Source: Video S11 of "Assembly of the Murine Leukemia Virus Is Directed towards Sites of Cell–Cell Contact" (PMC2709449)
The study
The authors use spinning disc confocal microscopy (3D stacks over time) to follow individual fluorescent MLV particles in living virus-producing cells, alone or cocultured with uninfected target cells that carry the virus receptor.

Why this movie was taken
It is a long-term recording of one producer cell and a target cell. The producer is a COS-1 cell (monkey fibroblast-like line) transfected to make MLV labelled with Gag-YFP (red; Gag is the viral structural protein) and also expressing dynamin2-CFP (green). The target is a rat XC sarcoma cell expressing the MLV receptor mCAT1-CFP (green). Both CFP proteins share the green channel and serve as markers for cell-cell contacts; only the producer makes Gag-YFP. Single panel, red and green merged. A z-stack was taken about every 134 s and merged into one image per time point; 225 frames, about 8 h 26 min by the printed clock (h:min:s). No scale bar is visible in the frames shown.

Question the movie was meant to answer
Over several hours, how do the two cells behave towards each other, and when and where do the red and green signals appear, change or move?

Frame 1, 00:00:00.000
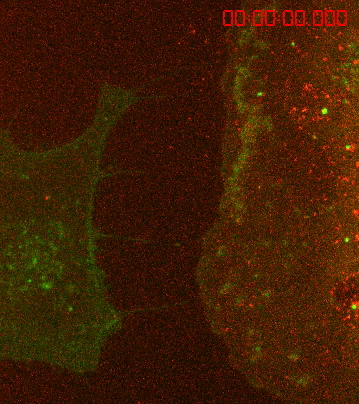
Two cells that could exchange virus face each other across a cell-free gap. The COS-1 producer makes MLV Gag, which is synthesised in the cytosol, binds the inner face of the plasma membrane or endosomal membranes, and multimerises into particles that bud off. Here Gag-YFP is mostly a diffuse cytosolic haze with small puncta, denser toward the cell interior and around a dark, rounded area that is probably a vacuole. The puncta may be assembling particles or Gag on endosomes; a merged stack cannot separate surface from interior. Nothing marks the edge facing the target as a preferred assembly site.

The producer's dynamin2-CFP, a GTPase that pinches off endocytic vesicles and associates with actin-rich membrane, lies in an irregular band just behind the leading margin, probably a ruffle, and in scattered spots. The XC target carries mCAT1-CFP, the receptor bound by viral Env, along its membrane and in a cluster of internal vesicles, probably endosomal or secretory. It has almost no Gag signal.

The target extends several thin processes, filopodia or retraction fibres, toward the producer, but none clearly forms a stable junction. The experiment can now test whether contact changes where Gag accumulates, and whether Gag then reaches the target.

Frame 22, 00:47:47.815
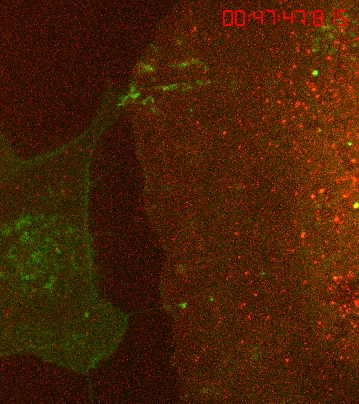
The two cells have made contact, and the contact has held for about 25 minutes, but Gag has not yet responded to it. The producer spreads across about half of the gap while the target's main margin hardly moves. By about 23 minutes the target's upper protrusion has reached the producer's edge, and CFP streaks then brighten and lengthen into the producer's territory. They are probably mCAT1-bearing target filopodia lying along the producer's surface; in related work, Env on the producer binds the receptor and anchors such processes. Dynamin2 recruited around them could also contribute, since both proteins carry CFP. The lower thin process, present from the start, now meets the producer beside small CFP spots, perhaps a second, smaller contact.

The producer's dynamin2 band breaks up and fades as it advances, even away from contact, so its ruffle has probably flattened into a spreading lamella. Gag puncta are scattered more widely but stay densest in the interior, with none concentrated at the contact and no clear transfer to the target.

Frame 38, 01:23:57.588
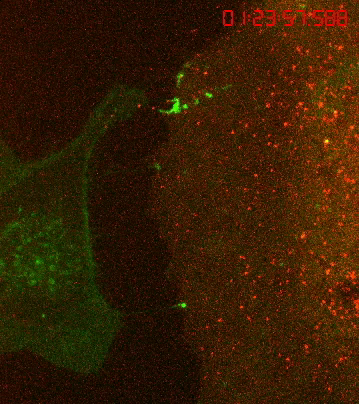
The broad contact is giving way to a few thin tethers as the producer withdraws, and the target has begun to take Gag from it. The producer's edge retreats along most of the front, and the long CFP streaks shorten into a bright cluster that moves back with it. The target's upper protrusion widens and follows, but its blunt tip then draws apart from the cluster, leaving at most a faint thread between them. This suggests mCAT1-rich filopodial tips held firmly by Env, although recruited dynamin2 remains possible. The lower contact supports that reading: its CFP spot brightens and stays put while the producer's edge retracts to it, with a faint thread leading back to the target. A third, weaker spot with a similar thread has appeared between them since about 55 minutes.

The target's upper protrusion shows no distinct Gag puncta until about 1:03, some 40 minutes after contact. Several then appear just behind the junction and later farther along it, and by the current frame two more lie in the new gap, in line between the CFP cluster and the protrusion's tip. They are probably particles captured from the producer. In other work, MLV bound to mCAT1 is carried along filopodia toward the cell body by actin retrograde flow (PMC2518865). The producer now shows nearly twice as many Gag puncta as at the start, consistent with continued assembly, but they remain densest in the interior and the contact shows no lasting Gag accumulation.

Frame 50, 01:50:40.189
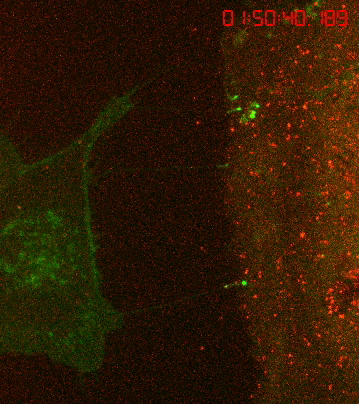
The target carries captured Gag along a filopodial bridge toward its body while the producer keeps withdrawing. Two puncta that lay in the gap between the CFP cluster and the target's upper protrusion at 1:26 reach the protrusion by 1:28. They then appear closer to its base in almost every frame, at the base by about 1:42, until only a faint one remains. They move opposite to the retreating producer, so drift or dragging is unlikely. Rearward transport of particles bound to mCAT1, probably driven by actin flow, fits best, though 134 s gaps leave their identity inferred.

The filopodia themselves hold on and are drawn out into long bridges. The target's main margin stays put while the gap roughly doubles, and the middle and lower threads lengthen to match, their CFP-bright tips riding back with the producer's edge. This favours mCAT1-bearing target membrane anchored by Env, although dynamin2 at the tips is not excluded. The target's upper protrusion tapers and pulls back, with faint threads still leading from it toward the bright cluster.

By contrast, a Gag spot in the gap stays still as the producer retreats past it, probably a particle left on the substrate. Gag still shows no clear enrichment at the contacts.

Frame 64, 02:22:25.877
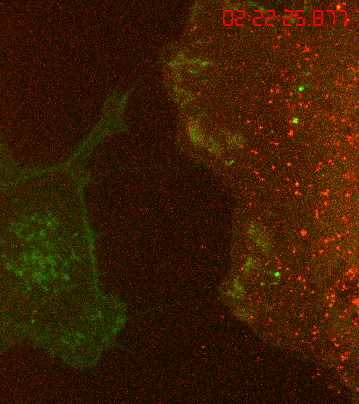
The producer switches from retreat back to protrusion, but the old contacts do not rebuild with it. An upper lobe pushes out by about 2:02 and a lower one by about 2:11, each with a broad, patchy CFP band behind its margin. This is probably dynamin2 returning to ruffling lamellae, since it follows the advancing edges rather than the bright contact spots. The upper lobe nears the fine process on the target's upper protrusion, but a new contact is not clear.

The bright contact cluster instead condenses into two main spots that travel inward as the edge moves outward, and the lower tip also ends up farther inside. They may be mCAT1-bearing filopodial tips torn off and carried by retrograde flow or endocytosed; surface and interior cannot be separated here. The middle tip stays at the margin, and a lower thread still leaves the target.

Gag puncta sit near one inward spot, but Gag shows no sustained enrichment at the contacts and no build-up on the target.

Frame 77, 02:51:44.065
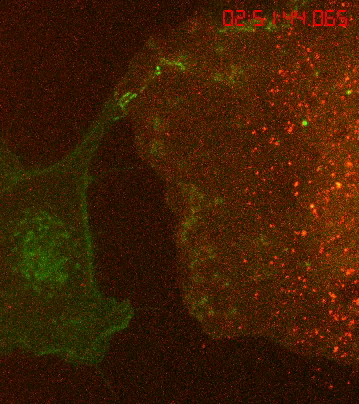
The cells rebuild contact at the target's upper protrusion, this time because the producer spreads onto it. The producer's edge meets the protrusion's tip by about 2:38 and then overlaps it. By 2:42 a beaded CFP streak leads from there into the producer's territory, and it has now sharpened into bright short segments at the junction and farther along. Probably these are target filopodia whose mCAT1 is concentrating through binding to Env. Dynamin2 may contribute, but its broad band behaves differently: it becomes nearly continuous behind the rest of the advancing margin by about 2:38, then breaks up and fades as the lamella flattens, as in the first advance.

The old tips keep moving inward, now including the middle one, while the margin moves outward. The middle and lower tips then dim until lost or barely visible, consistent with detachment and uptake, though bleaching or leaving the imaged depth is possible.

Gag puncta remain mostly interior, with no clear build-up at the new contact about ten minutes after it brightens.

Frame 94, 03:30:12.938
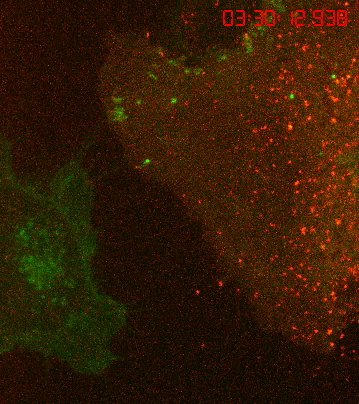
The renewed contact peaks, probably hands Gag to the target, and then thins to threads because the target withdraws. Until about 3:10 the CFP streaks at its upper protrusion brighten and fan into a row of short segments across the producer. A separate CFP spot forms at the producer's margin just below, where the target's middle thread meets it. By 3:16 the protrusion has collapsed to a faint thread, while the segments stay with the producer, break apart and become fewer. This fits mCAT1-rich filopodial ends held by Env, with thin links still running back to the target, although dynamin2 may contribute. The producer's upper lobe holds its position.

At the height of the contact a Gag punctum brightens at the junction from about 3:03 and appears nearer the target in successive frames. At 3:12 it sits on the tip of the target's protrusion, and it is lost from view as the protrusion collapses. This is probably another captured particle starting inward; its later fate is unknown.

The producer's lower front meanwhile retreats, ending its advance there. One Gag punctum stays fixed from about 3:05, first within the producer's outline, then exposed as the edge passes. This strengthens the idea that particles are left on the substrate, probably from the underside. Gag otherwise shows no lasting accumulation at the contact and no build-up in the target.

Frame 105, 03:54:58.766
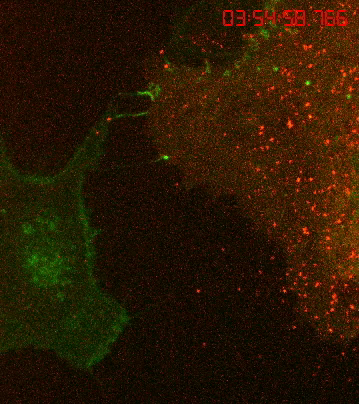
The target rebuilds the contact, and the producer's retreat then pulls it out into exposed bridges. By 3:41 the target's protrusion has regrown to the CFP cluster on the producer's upper lobe. The producer's edge then withdraws, and by 3:50 it uncovers bright filaments that become two taut bridges. Because they lie outside the producer's body and lead into the target's protrusion, their CFP is most likely mCAT1 in target filopodia, anchored by Env. The separate marginal spot also recedes with a thread behind it.

The target is again drawing in Gag. A punctum at the lobe's contact edge from 3:39 is met by the growing protrusion, and from about 3:48 it appears farther down that protrusion in each frame. A second follows, now at one bridge's base and also nearer the target's body than at 3:50. This fits captured particles moving rearward along target membrane, although their identity between frames is inferred.

Along the producer's collapsing lower front, several Gag puncta stay fixed as the edge passes, again fitting particles left on the substrate. Gag still shows no sustained enrichment at the contacts.

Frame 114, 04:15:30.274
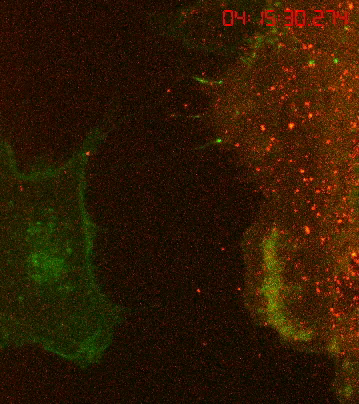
The target's bridges are probably delivering Gag particles before the contact thins out again. A punctum on the upper bridge at 04:01 appears at the protrusion's tip by 04:04, farther back at 04:08, and now at its base. Another preceded it along the protrusion. The first rearward step occurs while the protrusion is still extending, so its later collapse alone cannot explain the movement. Inward transport of captured virus along the target membrane, probably coupled to actin flow, is more likely, though identity between frames is inferred.

The protrusion then collapses after 04:04 as the producer's upper lobe withdraws. Three CFP segments still trail from the producer's edge, but their links to the target are too faint to confirm.

The producer's lower front reverses from retreat to protrusion. A thick CFP band forms behind it by 04:08 and advances with it, far from the target, so this is almost certainly dynamin2 in a ruffling lamella. Gag puncta do not concentrate there; those left on the substrate remain still.

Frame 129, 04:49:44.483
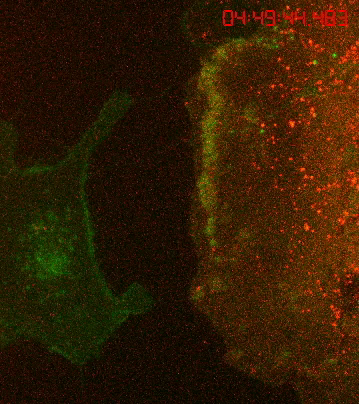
The target brings in Gag by two routes at once. The punctum at the protrusion's base stays nearby until 4:27. By 4:31 a similar one lies well inside the target's outline, and from about 4:36 it sits beside the mCAT1 vesicle cluster, where weaker Gag signal remains now. The long step makes identity uncertain; endocytosis is likely, but surface transport remains possible.

Meanwhile a second punctum rides a thin CFP thread that still runs from the protrusion's tip into the gap. It rests there until about 4:22, then moves toward the target in nearly equal steps and enters the protrusion's tip by 4:38. Two neighbouring Gag puncta stay fixed, so this is directed transport along target membrane, probably actin-driven, and it shows that the thread still works after the contact has thinned. The two fixed puncta look substrate-bound.

Protrusion spreads along the producer's front, with dynamin2 following the active margin: its band advances with the lower lobe, then appears in the upper lobe by 4:38 and fades below as that lamella flattens. Gag puncta lag behind and do not gather at the edge. The last bright bridge tip loses its visible thread by 4:38 and dims as the edge passes it, consistent with detachment. The target re-extends its upper protrusion and sends out a lower lobe, but no clear new contact has formed.

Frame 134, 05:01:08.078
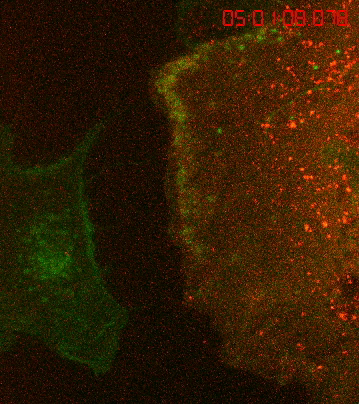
The producer concentrates its advance in the upper lobe, but the target withdraws its upper protrusion at the same time, so no contact forms. The lobe sharpens into a pointed corner that advances most after 4:54, while the lower front barely moves. Dynamin2 stays with it, brightest behind the corner and fading below as that part of the margin slows, as expected for actin-driven ruffling. The target's protrusion shrinks to a thin spike by 4:56. Its lower lobe merges into a broader, ruffled margin, probably because the membrane between the two lower lobes has spread.

Inside the producer, one CFP spot moves inward and dims, possibly an old mCAT1-bearing tip. Another appears behind the dynamin2 band by about 4:54 and stays put as the edge moves on; it could be a dynamin2 endocytic site or target membrane left on the substrate.

Gag puncta remain interior, one in the gap stays fixed, and the weak Gag signal in the target does not grow. Without contact, no new transfer is evident.

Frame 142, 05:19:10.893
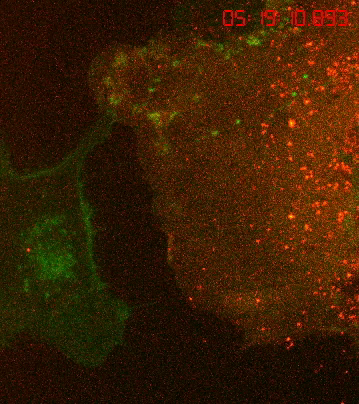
Contact re-forms because the producer's upper lobe and the target's protrusion now grow toward each other. The target's thin spike lengthens as the lobe advances, they meet by about 5:12, and the spike then thickens while the lobe spreads over its tip. The meeting may be chance, though in related work Env binding to mCAT1 stabilises such processes.

The producer turns from a pointed front into a rounded lamella. Its dynamin2 band rounds into an arc at the lobe's tip, fades along the side below, and by the current frame splits into patches. Bright spots inside the lobe could be dynamin2 or mCAT1-bearing target tips. The CFP spot I thought might be left on the substrate drifts slightly inward, making that less likely.

The producer's lower front retracts, again leaving fixed Gag puncta at or beyond its edge. In the target, a distinct Gag punctum beside the vesicle cluster is visible from 5:10, before contact, so it probably reflects earlier capture. Gag has not accumulated at the new contact.

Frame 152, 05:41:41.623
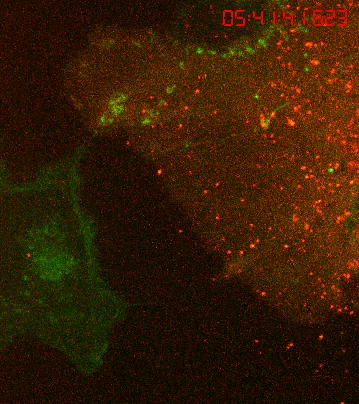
The two cells hold their renewed contact, although the target's protrusion thins to a faint thread by about 5:35. From about 5:30 the CFP at the lobe's lower corner condenses into bright short segments aligned with that thread and lasting through its thinning. They are probably mCAT1-rich filopodial tips held by Env. Dynamin2 may contribute, but the lobe's broad patches fade as it spreads, so the persistent signal tracks contact rather than ruffling.

Another CFP row brightens into beads along the producer's upper edge, beside a faint CFP area that may be another mCAT1-expressing cell.

The lobe, nearly free of Gag puncta when it formed, now fills with them. Their density rises two- to threefold between about 5:21 and 5:41, both behind the contact and in the half away from it, so assembly or arrival seems general rather than clearly directed to the contact. Deeper inside, a CFP streak lasts from about 5:23 beside Gag puncta that were already there. This closeness could reflect contact-associated assembly or shared endosomes, and is not yet clear enrichment.

The lower front retracts, exposing further Gag puncta that stay fixed. The target keeps its single distinct punctum, so new transfer is not evident.

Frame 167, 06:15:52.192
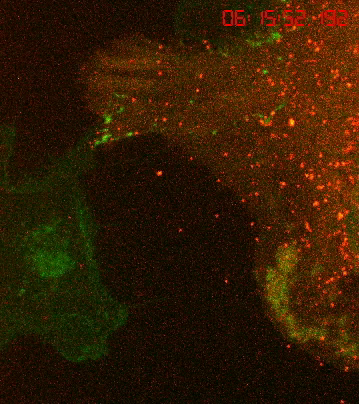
The target strengthens its hold on the producer's upper lobe while the rest of the producer's front retreats. Its faint thread thickens back into a tapered protrusion, and by about 6:04 the CFP patches at the lobe's corner have resolved into short segments that line up with it, then extend along the lobe's lower edge. These are probably mCAT1-bearing filopodia anchored by Env. The lobe develops lengthwise stripes as its tip draws back slightly, perhaps folds or actin bundles under tension.

Small Gag puncta now sit among the segments at the junction, closer to the target than before. They could be assembling or captured particles, but sustained enrichment is not yet shown, and the target's single distinct punctum is no longer clear.

The lower front retracts until about 6:04, exposing more fixed Gag puncta, then reverses. A thick CFP band forms behind the new lamella by 6:11, away from any contact, so it is almost certainly dynamin2; Gag does not gather there.

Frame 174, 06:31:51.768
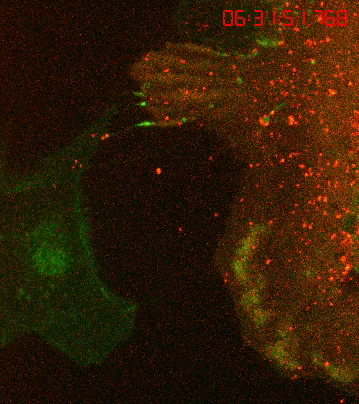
The target's bridges now appear to deliver several Gag particles, the clearest transfer so far. As the producer's upper lobe withdraws, especially after 6:20, the CFP patches at its corner sharpen into three tapered segments on the retreating edge. The lowest remains joined to the target's protrusion by a thin bridge, as expected for mCAT1-bearing filopodia anchored by Env and put under tension.

Gag puncta enter the target's protrusion from about 6:18, and several now lie from its tip to its base. One on the bridge at 6:27 appears nearer the target at 6:29 and at the protrusion's tip now. It moves opposite to the retreating lobe while substrate-bound puncta stay fixed, favouring transport along target membrane, probably actin-driven, over drift or dragging. Identity between frames is still inferred, and the target's cell body shows no clear build-up.

The producer's lower front advances in local bulges and reaches a fixed Gag punctum. Its dynamin2 band follows and breaks into patches as the lamella spreads, without gathering Gag.

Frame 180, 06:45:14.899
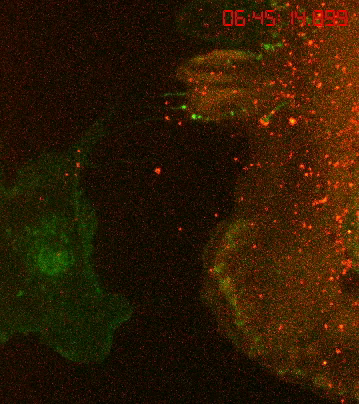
The target keeps moving captured Gag toward its cell body while the producer's retreat strips the contact to thin bridges. The two puncta at the protrusion's tip step back by about 6:36, then slow near its base, and one ahead of them seems to move into the body. The protrusion also shortens and fades, so retraction may add to actin-driven transport. A faint Gag spot now lies at the vesicle cluster, but its origin was not followed.

As the producer's upper lobe withdraws, three CFP tips ride on its edge and threads are exposed ahead of them, again fitting mCAT1-bearing filopodia anchored by Env. Three Gag puncta uncovered beside the threads stay fixed from about 6:40, so some of those I placed among the contact segments were probably substrate-bound particles rather than assembling ones, though stalled cargo on the bridges is possible.

The producer's lower front keeps spreading; its dynamin2 band advances, then thins and fades as that lamella flattens, without gathering Gag.

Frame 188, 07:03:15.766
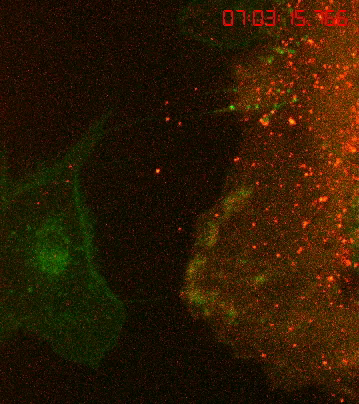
The producer's upper lobe collapses, drawing the target's bridges out further, while a possible second contact begins below. As the lobe shortens, its bright CFP tips move back with the edge and line up with older segments inside the producer. The lowest tip pulls a taut thread across the exposed gap toward the target's protrusion, which re-extends by about 6:56 and then tapers. Env-held mCAT1 filopodia under tension remain the best explanation.

The three Gag puncta near these bridges do not behave alike. Two keep their places, as substrate-bound particles would. The one lying on the thread shifts slightly at about 6:58 and does not fully return, while its neighbours hold still, so it is probably attached to the bridge and stalled there.

In the target, puncta at the base of the protrusion move slightly inward, and the cell body now shows about three distinct Gag puncta at a time, where earlier there was usually one. Delivery of the recently captured particles is the likely cause.

The producer's lower front pushes a blunt corner toward the target, and dynamin2 thickens into patches behind it as the margin farther down retracts. By 7:00 the target's lower lobe has a faint thread pointing at this corner, but contact is unconfirmed and Gag is not enriched there.

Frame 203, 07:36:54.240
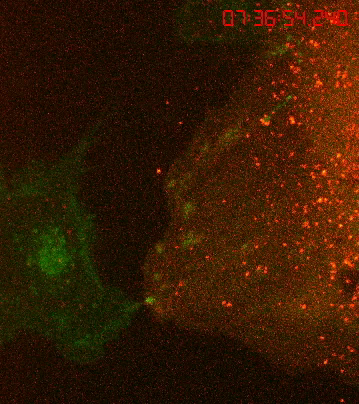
The cells shift their contact from the upper bridges to a new junction at the target's lower lobe. That lobe sharpens toward the producer by about 7:10, then blunts. The producer advances fastest between 7:19 and 7:26, closing most of the gap, and CFP spots cluster at its leading corner by 7:32. The target then extends a pointed process that now meets a bright CFP spot there. This is probably mCAT1 gathering where Env binds it, but dynamin2 patches at that corner remain possible.

Dynamin2 elsewhere follows the producer's filling upper margin, then breaks up as it spreads. That lamella surrounds the old CFP tips, leaving a streak inside the producer with no visible link to the target.

Two of the three Gag puncta near the old bridges stay fixed. The third, which lay along the thread, is gone by 7:08, supporting the view that it was bridge cargo, though it was not seen arriving. The target's body keeps about two to four distinct Gag puncta per frame, more than in its first hours, so delivered Gag has built up modestly. A few Gag puncta lie behind the new contact, without clear enrichment there.

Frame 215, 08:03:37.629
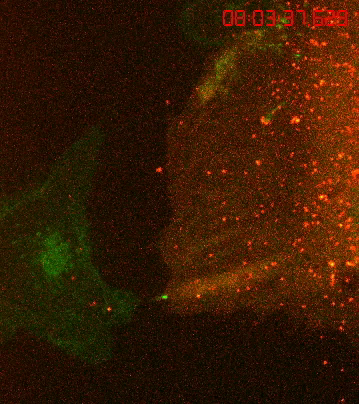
The new lower contact thins into a bridge and probably delivers a Gag particle to the target within about 15 minutes. The CFP tip sharpens by 7:45 and stays on the producer's corner as both cells draw back, trailing a faint thread toward the target. This favours mCAT1 in an Env-anchored filopodium over dynamin2. A Gag punctum appears beside the tip by 7:50, pauses, reaches the target's lobe by 7:59 and now lies inside it. It moves opposite to the retreating producer while gap puncta stay fixed, so transport along target membrane, probably actin-coupled, is likely, though identity is inferred.

A ridge of diffuse Gag-YFP forms behind the contact as the producer's lower margin retracts, probably a fold thickened under tension rather than assembly. Scattered puncta along it are not clear enrichment.

Dynamin2 shifts to the producer's advancing upper margin and fades below as that lamella flattens. The target's upper protrusion broadens without reaching the producer.

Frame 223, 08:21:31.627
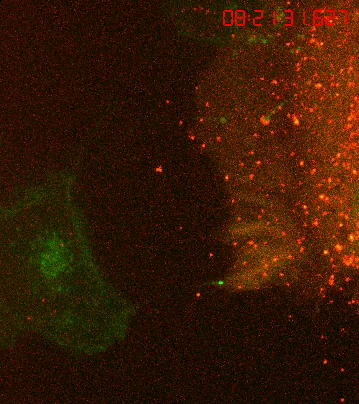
The producer's retreat stretches the lower bridge, and the anchor on its edge outlasts any clear link to the target. The producer's front withdraws slowly until about 8:12, then faster, and the CFP tip rides back on its corner, trailing a thread that visibly lengthens by 8:12. Now only a short stub shows, so the bridge has thinned beyond detection or snapped. An Env-held, mCAT1-rich filopodial tip remains the best explanation. Diffuse Gag-YFP ridges multiply behind the retreating margin, fitting folds in a contracting lamella.

At least two Gag puncta behind this contact stay fixed as the edge passes, so they were probably on the substrate, not assembling there.

The delivered punctum stays in the target's lobe until about 8:10, moving slowly inward and then dimming, after which it cannot be followed. Fainter Gag spots lie deeper in the target, whose body shows about two distinct puncta per frame, slightly fewer than before, so accumulation does not continue. The target's upper protrusion narrows to a spike by 8:10, then collapses. Dynamin2's upper band disappears as that margin stops advancing, consistent again with ruffling.

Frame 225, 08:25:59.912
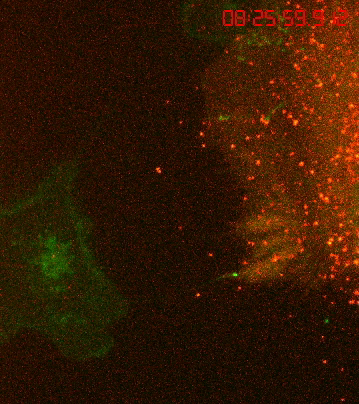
The producer keeps contracting, and the last bridge's anchor still holds to its corner as the movie ends. The CFP tip is carried farther from the target with the edge, and its stub turns but stays straight, pointing back toward the target's lower lobe. A severed filopodium would probably slacken or recoil, so an Env-held, mCAT1-bearing bridge still under tension is plausible, though its far end is too faint to confirm. The target's lower lobe draws back slightly and becomes scalloped, while its upper protrusion broadens briefly by 8:23, then fades.

One Gag punctum beside the anchor stays fixed as the corner passes it, again fitting a particle on the substrate. The diffuse Gag-YFP ridges tighten with the retreat, as folds would. A faint Gag spot lies at the target's vesicle cluster, but its origin was not followed, and no new transfer is visible.

Over eight hours, then, contacts formed, stretched and broke repeatedly. They probably delivered individual particles along target bridges, without clear lasting Gag enrichment at the contacts.

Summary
The COS-1 producer assembles MLV Gag into particles, and the XC target captures some through filopodia, probably held by viral Env binding mCAT1. The cells began separated and made contact by 0:23. As the producer retreated (1:24–1:50), it drew the contacts into thin bridges. Contact re-formed by about 2:38, thinned to threads by 3:16, was rebuilt by 3:41 and thinned again after 4:04. It formed again by 5:12, then moved to the target's lower lobe by 7:37, where one CFP anchor remained on the contracting producer at 8:26.

Gag puncta in the producer rose from about 115 to 210 per frame by 1:21, then stayed between about 160 and 200, mostly in its interior. The target's protrusion held no distinct Gag until about 1:03. Individual puncta then apparently moved along target bridges or protrusions toward the target's body, again and again (1:26–1:46, 3:03–3:12, 3:39–4:06, 4:01–4:38, 4:24–4:40, 6:18–6:36, 7:50–8:04). This is probably actin-driven transport along target membrane, as shown for MLV on filopodia in other work (PMC2518865), with protrusion collapse contributing at times. The target's body usually held about one distinct Gag punctum or none, and about three from 6:42 to 8:08. The producer's broad CFP bands, probably dynamin2, followed its advancing margins, and Gag did not gather there.

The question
The movie answers this partly. It clearly shows repeated approach, contact, stretching and withdrawal by both cells (2:52, 5:01, 6:45, 8:26). Short, bright CFP segments mark the contacts, most likely mCAT1 in target filopodia, although dynamin2 carries the same fluorophore. Diffuse CFP bands appear away from contacts at advancing producer edges (5:01). Gag puncta multiply mainly inside the producer, and several probably reach the target, first about 40 minutes after contact. The best-followed one moves in nearly equal steps along a thread while its neighbours stay fixed (4:24–4:40). Identity is inferred across 134 s gaps. Lasting Gag accumulation at contacts is not shown: allowing for CFP spill into the Gag channel, puncta on the CFP segments are mostly no denser than elsewhere at a similar distance from the edge. They are about one and a half to two times denser only around 6:15–6:55 and, from very few puncta, 7:30–7:56. Several nearby puncta also proved fixed when the edge retreated. Because merged stacks hide depth, contact-directed assembly is neither demonstrated nor excluded.

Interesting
Retreating producer edges expose Gag puncta that stay fixed, many visible at 8:26. They may be particles budded from the cell's underside, or material torn off with adhesions. I am confident they are fixed, but not how they were released. At least one punctum resting in the gap later moved along a thread to the target (4:24), so some exposed particles are held by target membrane. TIRF imaging, surface Env staining and budding-defective Gag would separate these possibilities.

A CFP streak stays inside the producer beside Gag puncta from about 5:23 to the end, while the margin moves around it. It could be target membrane torn off with its receptor, or a dynamin2-coated structure; I am unsure which. Separate fluorophores and an extracellular tag on mCAT1 would identify it and show whether it is internalised.

Diffuse Gag-YFP forms ridges in retracting producer regions near anchored bridges (6:45, 8:26). They are probably folds under tension, with moderate confidence, but Gag might instead be recruited. A cytosolic reference dye, a membrane marker and cutting a bridge by laser would test this.

